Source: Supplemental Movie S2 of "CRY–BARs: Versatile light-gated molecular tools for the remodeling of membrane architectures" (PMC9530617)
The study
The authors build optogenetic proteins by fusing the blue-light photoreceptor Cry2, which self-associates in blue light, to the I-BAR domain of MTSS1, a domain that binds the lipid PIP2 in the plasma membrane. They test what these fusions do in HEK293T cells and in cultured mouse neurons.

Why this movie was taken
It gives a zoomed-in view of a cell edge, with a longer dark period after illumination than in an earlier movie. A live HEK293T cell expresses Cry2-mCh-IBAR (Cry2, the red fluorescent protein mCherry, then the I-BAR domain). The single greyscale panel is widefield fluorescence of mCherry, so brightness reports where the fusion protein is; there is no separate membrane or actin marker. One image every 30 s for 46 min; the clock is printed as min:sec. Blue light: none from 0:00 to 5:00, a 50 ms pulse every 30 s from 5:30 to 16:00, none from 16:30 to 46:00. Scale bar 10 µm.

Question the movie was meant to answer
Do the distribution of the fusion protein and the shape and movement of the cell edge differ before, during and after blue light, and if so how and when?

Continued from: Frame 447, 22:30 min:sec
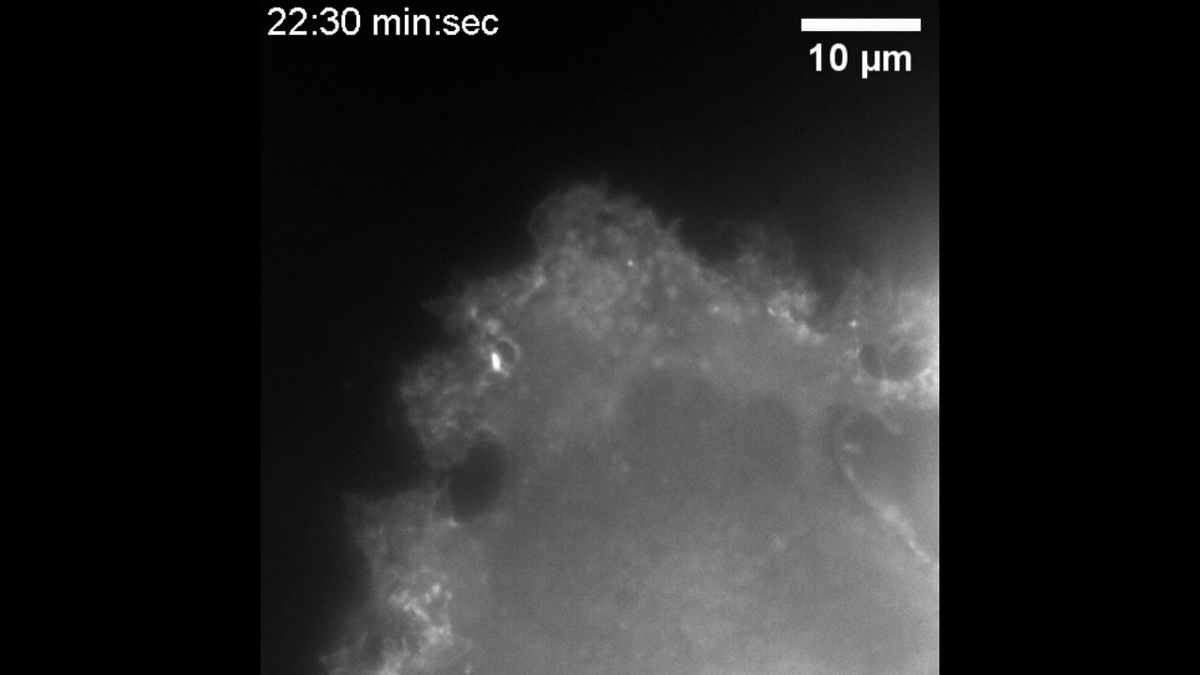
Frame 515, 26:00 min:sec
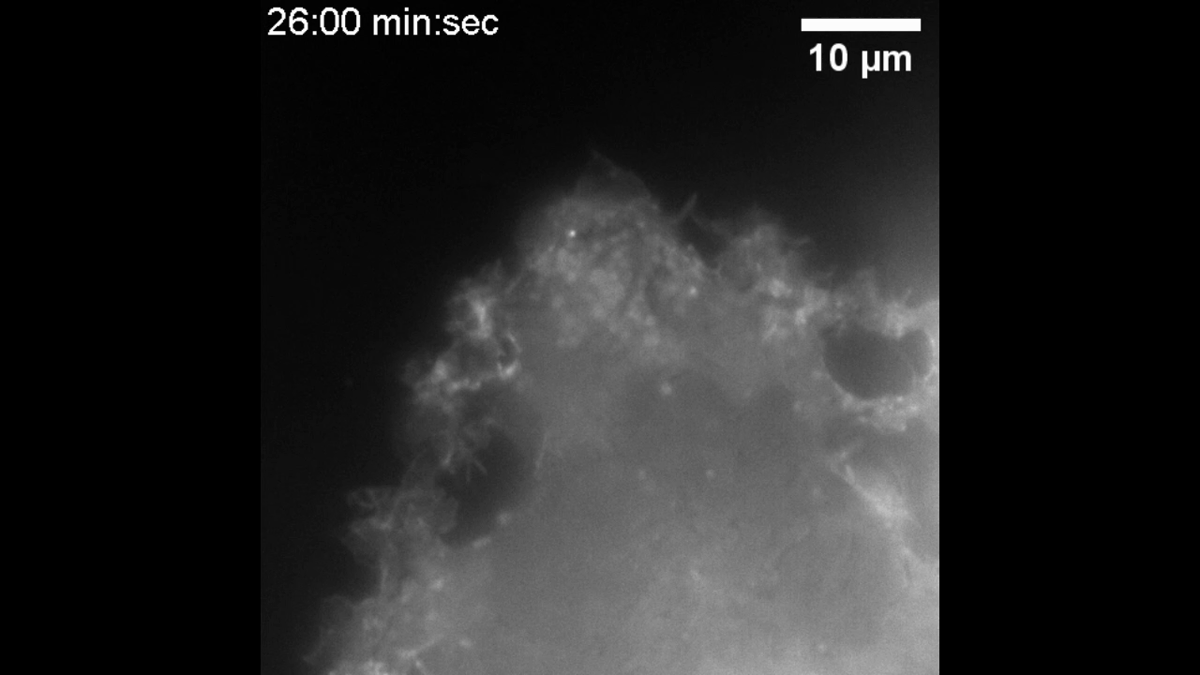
About 10 min into darkness, the cell keeps extending ruffles while the dark compartments behind them expand. Next to the bright neighbouring region, the compartment starts as a 5–6 µm space crossed by a thin fold. It rounds up by 24:30, then takes in the side pocket by 25:30 to reach about 9 × 6 µm, with a beaded, labelled rim. The flank compartment lengthens past 10 µm, and by 26:00 branched processes cross its mouth. Growth at the margin, rather than shrinkage or inward travel, weakens the macropinosome reading; open cups, membrane-roofed spaces or swelling vacuoles fit as well.

The apex veil advances, falls back by 24:30, then reaches about 2–3 µm beyond its earlier edge, probably driven by cycles of actin assembly. The upper flank's bright rod merges into the rim of a ring by 23:30, which widens and dims by 26:00, so the rod was probably part of a curled fold. The lower lobe's dense folds also fade, as expected if Cry2 oligomers continue to dissociate, but the upper flank's folds brighten, so bunched membrane can still concentrate the signal in darkness.

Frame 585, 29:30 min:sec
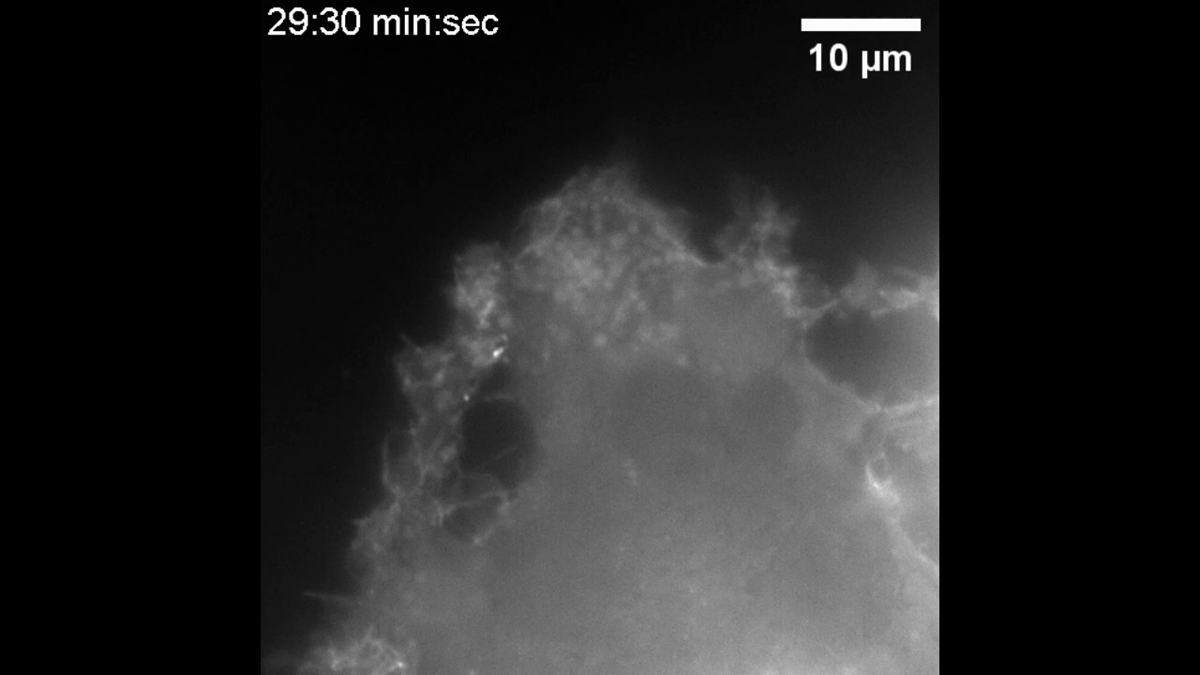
The cell's spreading phase shifts from pushing outward to subdividing and smoothing its new membrane. On the flank, folds invade the long compartment and fill its lower part by 27:00. By 29:30 a smooth oval of about 6 × 7.5 µm and a smaller pocket remain, separated by a labelled strand and walled off by a lacy mesh joining the lobes. The compartment beside the neighbouring region instead widens beyond 11 µm, and its beaded lower rim becomes a thin line by 29:30. Tension or fluid pressure could unfold that rim; the compartments' persistence without clear inward travel still argues against typical macropinosomes.

At the apex, spikes come and go while labelled, granular membrane replaces the thin veil, probably by ruffles folding back.

The upper flank's ring tightens into a bright arc by 26:30, then a patch about 1 µm across that persists more than 13 min into darkness. A labelled line also returns to the shoulder. Dense fusion patches therefore do not require ongoing light; membrane folding, basal binding or residual oligomers could maintain them.

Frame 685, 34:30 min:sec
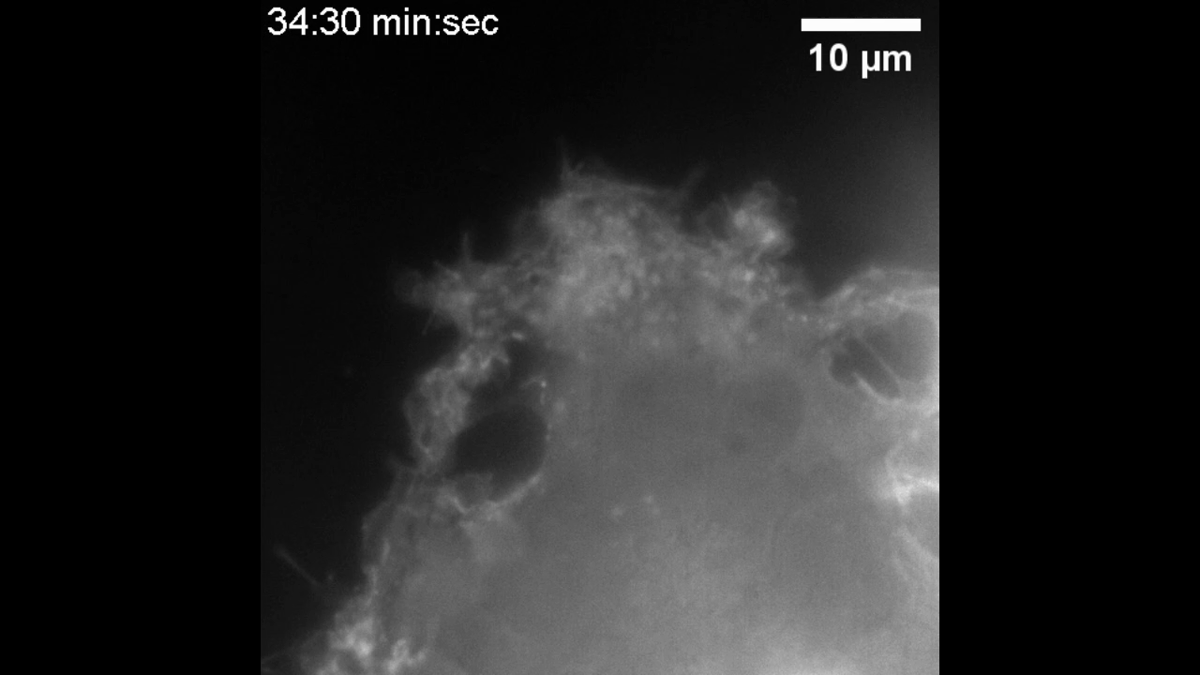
About 18 min into darkness, the cell redistributes its edge rather than spreading further: its outlined area, back near the pre-light value at 29:30, slips by about 3%. The upper flank lobe still fans out by about 4 µm with fine spikes, mostly after 31:00. A taut labelled strand bridges the notch between apex and tuft by 33:30, and granular membrane fills behind it. Actin-driven ruffles and filopodia probably drive these local advances, while other stretches of edge hold or draw back.

The upper flank's bright patch stretches into a curl, shrinks to a point by 32:00 and is nearly gone by 34:30, so it was a slow-turnover fold, not a permanent deposit. Folds on the lower lobe meanwhile brighten.

The flank compartment is repeatedly crossed by strands and reshaped, yet stays in place as an oval of about 7–8 µm, more like a space framed by living membrane than a travelling vesicle. The one beside the neighbouring region is largely veiled after 32:30, leaving a dark slit of about 6 µm; membrane may have spread over it, or it may have partly collapsed.

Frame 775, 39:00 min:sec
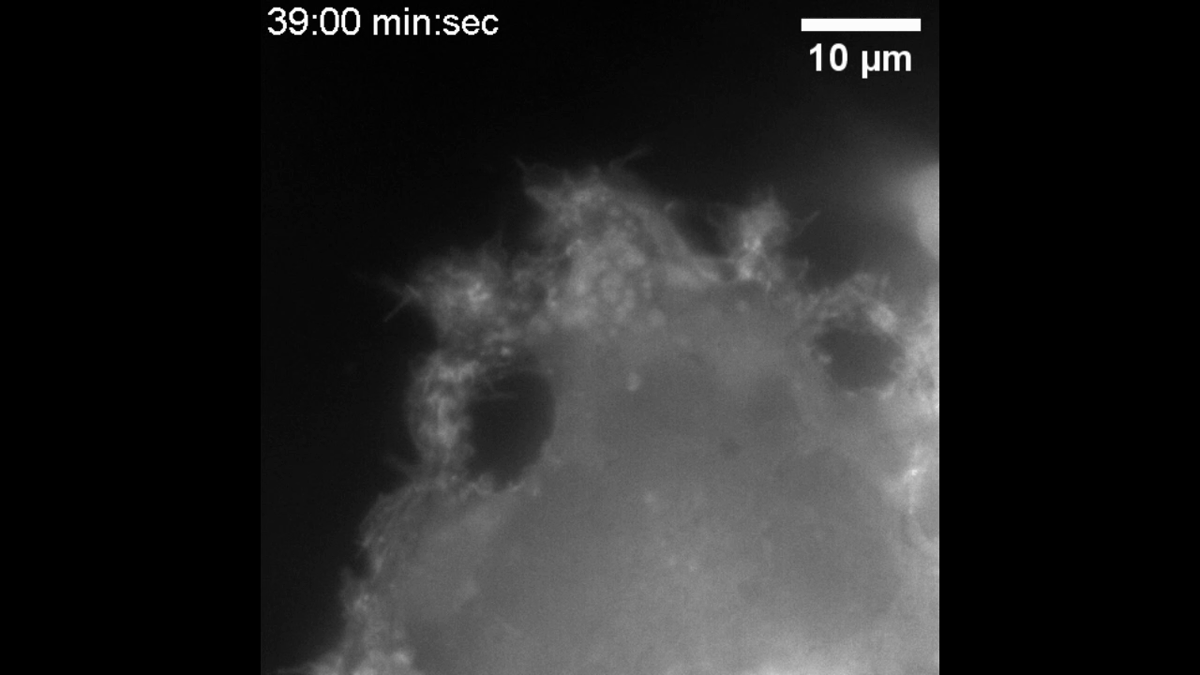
About 23 min into darkness, the cell gathers membrane in some places while extending it in others. The tuft narrows into a bright stalk by 36:30, sends out a thin, faint veil of about 4 µm by 37:30, and bears fine spikes by 39:00. Meanwhile the notch beside it deepens by about 3 µm. The upper flank lobe also gathers folds into a bright core with radiating spikes, whereas the lower lobe's bright folds disperse. Local actin assembly and retraction probably drive this. Bunching therefore needs no light, but here protrusion continues around it, unlike during the consolidation at 7:00–9:00.

The compartment beside the neighbouring region reopens to about 9 µm by 35:00–36:00, so a membrane veil explains its earlier slit better than collapse. Folds then narrow it to about 5–7 µm with a scalloped rim. The flank compartment is invaded by folds at 35:00, then becomes a taller oval, still in place, so both spaces' boundaries remain actively remodelled.

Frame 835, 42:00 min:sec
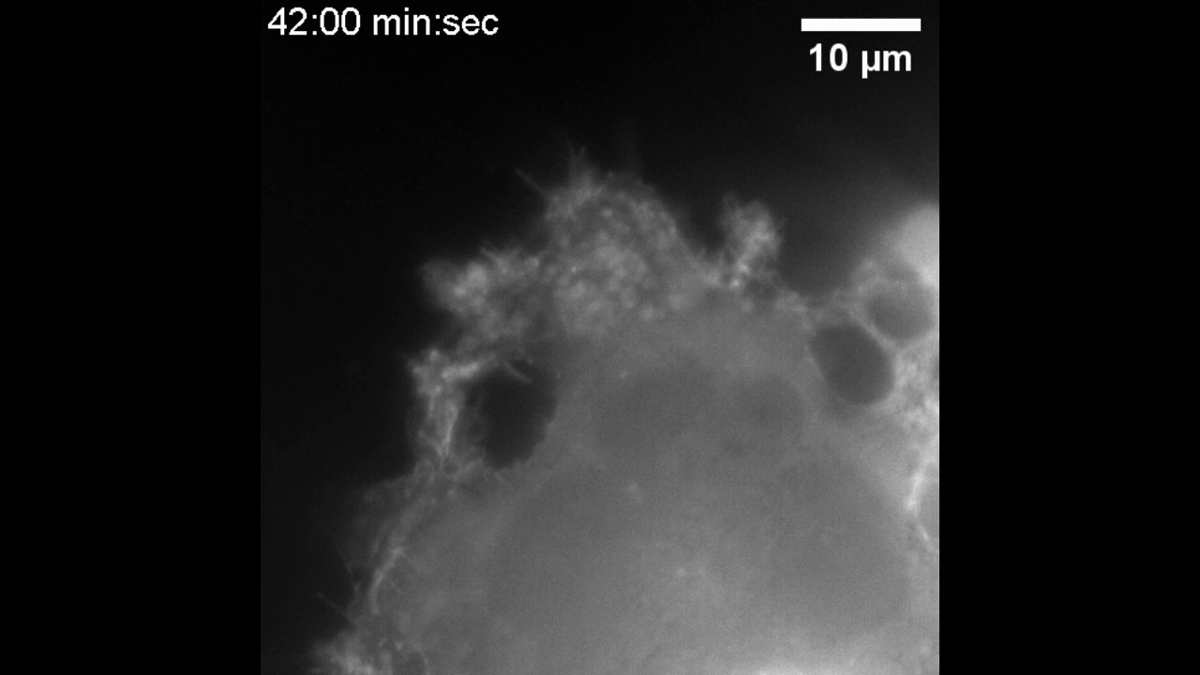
About 26 min into darkness, the cell is still throwing out thin membrane while its compartment walls grow smoother. Beside the neighbouring region, folds cross the compartment until 41:00; by 42:00 it is a clean oval of about 6 × 7 µm. A second space, hinted at by 40:00 and clear by 40:30, is framed next to it by ruffled membrane and reaches about 5 µm, with a labelled wall between them. Fluid pressure or membrane tension could round such spaces, but widefield still cannot show whether they are sealed.

A thin strand from the apex arches over the tuft at 40:30, then falls back by 41:30, and the tuft loses its long spikes. Below the flank compartment, a faint veil spreads about 5 µm outward by 41:30, while the folds behind it align into a bright line. This is probably actin-driven extension over a retained, folded margin. The line resembles those formed under light, so line formation alone is not a specific sign of Cry2 clustering.

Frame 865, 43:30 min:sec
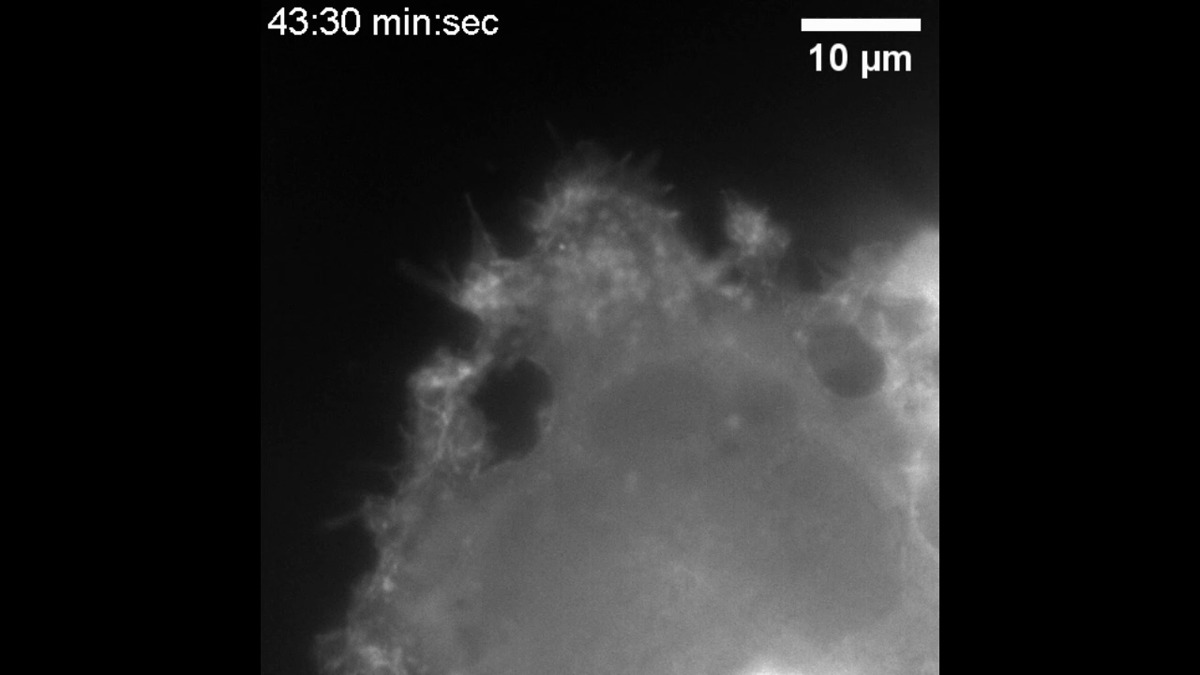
About 27 min into darkness, the cell trades broad ruffles for slender spikes along its flank, while the fusion stays spread through a fine mesh with only small bright cores. The upper flank lobe draws in by about 2–3 µm and compacts into a spiky core bearing two processes about 5–6 µm long. One is already about 4 µm at 43:00 and keeps lengthening into open space, so it is probably a growing filopodium. The other, thicker and blurred, tips out about 2 µm beyond the lobe's earlier edge while the lobe withdraws around its base, so growth and exposure by retraction both contribute.

Lower down, the faint veil withdraws by about 2–3 µm, leaving fine spikes, and the aligned bright line breaks into puncta by 43:00, so that line was short-lived. The apex adds a spiky fringe. Local actin turnover probably drives these opposite moves.

The smoothing of compartment walls was also temporary: folds scallop the flank compartment from 42:30, and membrane largely covers the newer space beside the neighbouring region by 43:30. Its older partner keeps its size. Another pocket appears beside the tuft as strands partly bridge the notch, supporting spaces framed by ruffles.

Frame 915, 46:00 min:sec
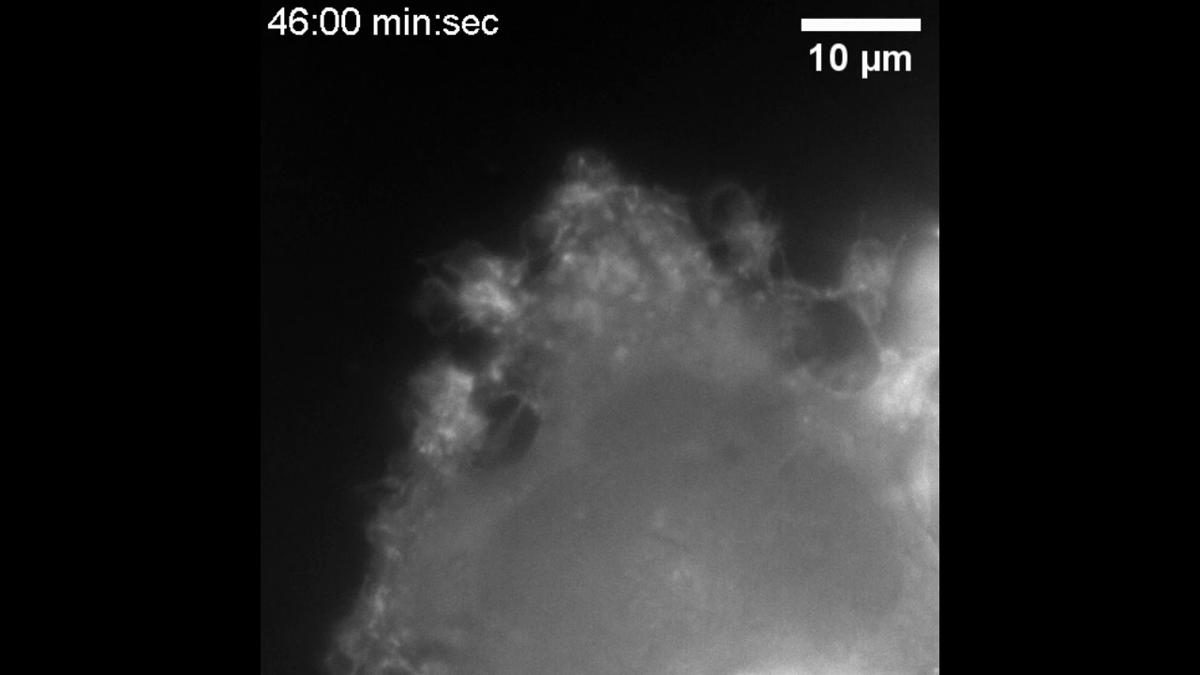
About 30 min into darkness, the cell is still actively ruffling, but its outlined area has held nearly constant since about 35:00, so this is vigorous local turnover rather than net spreading. The upper flank lobe's slender process is lost by 44:30, a short life that fits a filopodium; the thicker one shortens to a blunt, knobbed stub, and curled folds replace it from 45:00. The lower lobe gathers its open mesh into a dense, bright mass by 46:00. Straight processes about 5 µm long lie between apex and tuft at 45:30, then give way to looped membrane, probably as actin-supported spikes bend or fold back.

Folds invade the flank compartment at 45:00–45:30, and it shrinks mainly from its upper end, from about 9 to 6 µm. The one beside the neighbouring region enlarges to roughly 7–8 µm beneath a taut labelled strand. Opposite changes suggest local membrane remodelling rather than whole-cell swelling.

Overall, light coincided with smoothing and retraction, and darkness with spreading within minutes. Bunched fusion without light, and a single cell with one light cycle, limit attribution to Cry2 clustering.

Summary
The fusion's I-BAR domain binds PIP2 on the inner face of the plasma membrane, and blue light makes its Cry2 part self-associate, which should strengthen membrane binding. In darkness (0:00–5:00) the HEK293T cell already turned over labelled, filopodia-like processes and briefly enclosed a small dark pocket, while its outline barely moved. Within two pulses, by 6:00, the margin became brighter and beaded as the interior dimmed by about 6%. From 7:00 to 9:00 fine processes were lost and the edge became a thin labelled line with dense patches. By 14:30 it had pulled into bays, probably under cortical tension, and its outlined area was about 11% smaller; retraction then stalled while pulses continued.

After the light ended, thin veils spread from 17:30 and the patches broke up, probably as Cry2 oligomers dissociated and actin assembly resumed. Broad ruffling followed from about 20:00, with dark compartments between folds. The outlined area returned near its starting value by 27:00–30:00, then settled about 3% below it while local turnover stayed vigorous to 46:00.

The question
Partly answered. Both the fusion's distribution and the edge's behaviour differ between phases. Before light, processes turn over on a stable outline (0:00–5:00). During light, the fusion concentrates at the margin by 6:00, and smoothing and retraction follow (7:00–14:30). Afterwards, patches disperse and the edge spreads (17:30–27:00), then ruffles without net spreading (34:30, 46:00).

The timing fits Cry2 switching. In the study's companion movie of three fusions, margin contrast roughly doubled after light began in cells with either I-BAR–Cry2 fusion but hardly changed with the WH2-containing fusion, so illumination alone is an unlikely cause. This movie is still one cell and one light cycle, without a Cry2-mCherry control. Focus changes affect brightness, folded membrane can mimic enrichment, and labelled lines also formed in darkness (42:00).

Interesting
1. The cell stops shrinking before light ends, then spreads within about 2 min of darkness and regains nearly its whole starting area. The apex looks extended late on, but a field drift of 1–2 µm accounts for much of this, so a rebound beyond the start is not shown. Partial oligomer loss or actin feedback could trigger spreading. Confidence in the area cycle is high, in its cause low; cells in another companion movie shrank similarly but had not regained area 11 min after light. Vary pulse number and dark time, with a Rac sensor.

2. Large, lasting dark compartments appear only after light, stay in place and are repeatedly crossed by folds, but a smaller one formed briefly at 2:00–3:00, so enclosing space is not specific to light. They could be spaces framed by ruffles, open cups or vacuoles. Confidence in their persistence is high, in their nature or link to light low. Image in 3D with a membrane marker and fluid-phase dextran, adding a washout to test sealing.

3. The cell loses fine processes as the fusion concentrates, although overexpressed I-BAR domains typically produce protrusions, which can lack bundled actin (PMC4634128). In the companion movie with actin-GFP, spikes collapse within a minute while much actin stays bunched with the fusion, so wholesale loss of actin is unlikely; crosslinking or contraction fits better. Confidence is moderate for the loss, low for the mechanism. Inhibit myosin II and compare a PIP2-binding mutant.

